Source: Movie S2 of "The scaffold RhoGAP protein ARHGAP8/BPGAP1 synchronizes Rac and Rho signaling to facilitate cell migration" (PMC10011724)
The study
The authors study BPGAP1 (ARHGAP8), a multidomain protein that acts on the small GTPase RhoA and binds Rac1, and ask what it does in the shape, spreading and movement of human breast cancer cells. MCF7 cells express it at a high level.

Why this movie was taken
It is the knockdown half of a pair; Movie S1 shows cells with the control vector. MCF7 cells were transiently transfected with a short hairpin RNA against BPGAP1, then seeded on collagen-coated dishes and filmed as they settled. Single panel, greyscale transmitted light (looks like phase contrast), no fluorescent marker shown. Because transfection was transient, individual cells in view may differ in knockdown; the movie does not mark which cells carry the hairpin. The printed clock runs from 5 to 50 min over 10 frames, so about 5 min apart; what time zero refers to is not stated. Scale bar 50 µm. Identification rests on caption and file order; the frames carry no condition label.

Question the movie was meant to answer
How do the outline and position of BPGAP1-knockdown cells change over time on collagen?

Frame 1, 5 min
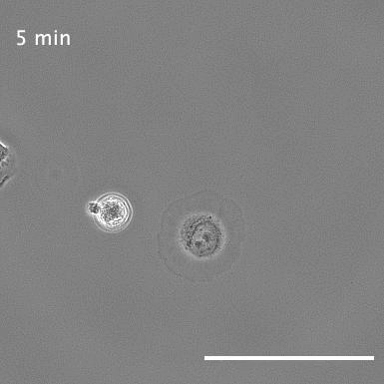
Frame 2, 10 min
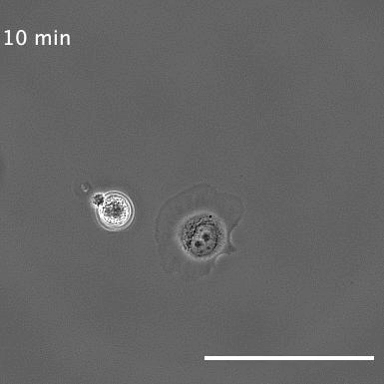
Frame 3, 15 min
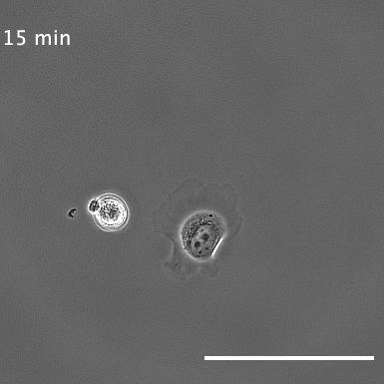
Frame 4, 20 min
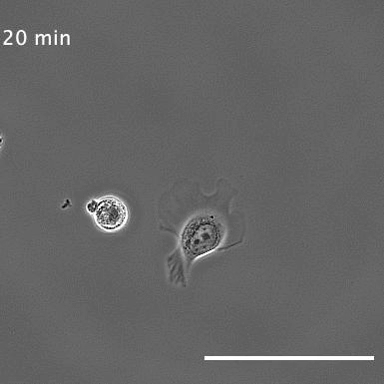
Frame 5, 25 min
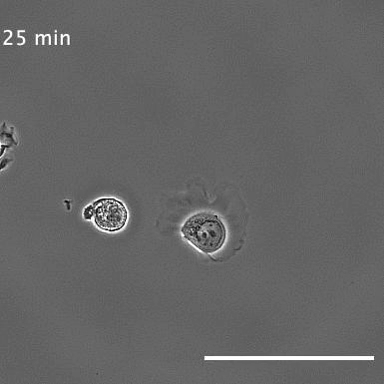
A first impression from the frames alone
A cell in the knockdown movie resolves a symmetric disc into one broad smooth lamella with one concave rear. Seen: an even disc at 5 min, patchy collapse at 10-20 min, a half-moon at 30 min, and a crescent with a broad smooth sheet and short tail at 45-50 min. Lamella, nucleus and tail advance together at the end. From my earlier notes, the two main vector-control cells of Movie S1 keep several narrow arms. Outline instability is shared by both movies, so the difference lies in how many fronts coexist. Inference: BPGAP1 may sustain several competing protrusion zones by locally restraining RhoA and engaging Rac1. Losing it would let one front win. This is few cells with unmarked knockdown, and controls may have been plated longer.

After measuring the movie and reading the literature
Cell in knockdown dish forms one broad front
In a dish treated to remove the protein BPGAP1, one of three breast cancer cells turned from a flat disc into a crescent with one broad front, and in a separate film 4 of 7 BPGAP1-poor cells but 0 of 6 BPGAP1-rich cells had that shape at 40 minutes; cause is untested.

What is missing comes first: knockdown is unmarked, plating times are not matched, fronts were not counted blind, and no RhoA or Rac1 activity was imaged. Cause and mechanism are therefore untested.

What is seen: one of three cells in the knockdown film goes from disc to half-moon by 30 min and to crescent by 45-50 min. Its area stays steady, the offset between cell centre and nucleus rises unevenly from 0.09 to 0.25-0.31 of the cell radius, and the nucleus starts moving once the half-moon forms. The front is broad but not fixed: it swings by 80 degrees in the last 10 min and has a second lobe at 35-40 min. The second cell becomes a spindle and the edge cell is multi-armed. Both scorable control cells keep several tips and form no crescent; a third is cropped. The tip counts separate the films only weakly.

Movie S3, not used by the first reader, is the best support. Cells of a line without detectable BPGAP1 are strict crescents in 4 of 7 cases at 40 min; with BPGAP1, 0 of 6, four being armed and two border cells broad and ragged. This corrects my earlier 6 of 7. It is an eye count of one field each (Fisher about 0.07 two-sided), on single-cell colonies, and automatic counting did not back it up. A second published field looks the same.

Figure 4E adds a fixed 30-min comparison with another RNA sequence: the control cell is ringed by tips, the knockdown cell has a broad sheet without them. This weakens the timing rival. But that knockdown cell has several blunt corners, so loss of tips repeats while the single front does not. Figure S4D's knockdown cell is fan-like, yet its rescue cell is broad as well.

On mechanism, knockdown cuts active Rac1 to about a tenth, but GAP-dead BPGAP1 leaves discs, and ROCK inhibition gives crescents and arms together. Losing RhoA restraint alone does not make one front.

The paper prints these cells in Figure 2A, reports fewer thin protrusions and plots only aspect ratio. Left as new are the front count and the point that this cell is polarized front to rear though not elongated. The nearest other opened paper shows that silencing Arhgap21/23 removes separate protrusions but gives all-round ruffling. I rate it a new case of a known kind, suggestive only, and checkable on the authors' recordings.

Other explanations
1. Time after plating or attachment state (0.25 as main cause of S1 vs S2). For: S1 is past any disc stage at clock 5 min; an S2 cell stays round to 30 min; time zero undefined. Against: Fig 4E at a fixed 30 min shows the same tips-versus-sheet difference (one cell each); S3 panels both start from suspended cells and diverge. Untested: matched MCF7 timing.
2. Cell-to-cell variation or an untransfected cell (0.3). For: 1 of 3 in S2; the edge cell is multi-armed. Against: S3 4 of 7 vs 0 of 6.
3. Pair versus lone cell (0.15). For: S1 is a touching pair. Against: touching S3 control cells still form crescents, and the lone control cell of Fig 4E has tips.
4. Clone difference in S3 (0.25 for the S3 contrast). For: single-cell colonies. Against: the MCF7 comparison points the same way, on few cells.
5. Neighbour contact chose the front (0.1 for origin). For: the front swings 80 deg as the neighbour passes beneath. Against: the half-moon is present at 25-30 min, before contact at 35.
6. Imaging artefact (below 0.03): sharp outline, no repeated frame.

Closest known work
Nearest, opened: PMC10011724 (source). Same cells and same loss of thin protrusions. Left as new: the crescent reading, front count and nucleus offset, and that 'less polarized' there means less elongated.
PMC4894969 (opened): in MDA-MB-231, silencing Arhgap21/23 or Pk1 raises active RhoA and replaces separate protrusions with ruffling all round. Same: losing a RhoGAP removes separate protrusions. Differs: all-round, not one front; other GAPs; exosome-stimulated cells.
PMC5916526 (opened): theory of one winning versus coexisting GTPase clusters. Same logic; no BPGAP1, no experiment on these cells.
PMC4179493 (abstract only): Coro1C/RCC2 focus active Rac1 to one protrusion; different proteins.
PMC3086868 (abstract only): adhesion strength alone alters fan shape in keratocytes.
PMC2171315: recalled lead, not available, not used.

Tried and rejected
Failed: arm count by morphological opening (S2 cell 0-1; S1 split wrongly; S3 merged, missed or, for control crescents, scored 1-3 arms), so it does not support the S3 contrast, which rests on eye counts. Failed: lamella arc above 8.5 um (270-360 deg, halo filled the rear). Weak: tip count, because ranges touch and overlap at early times. Corrected: S3 '6 of 7' to 4 of 7, and BPGAP1 cells '0 without arms' to 2 of 6 without arms. Rejected: contact as origin of the front; loss of RhoA restraint as sufficient. Bars in Fig 2A (30 um) and S2 (50 um over 169 px) were not reconciled exactly, so micrometres are approximate.

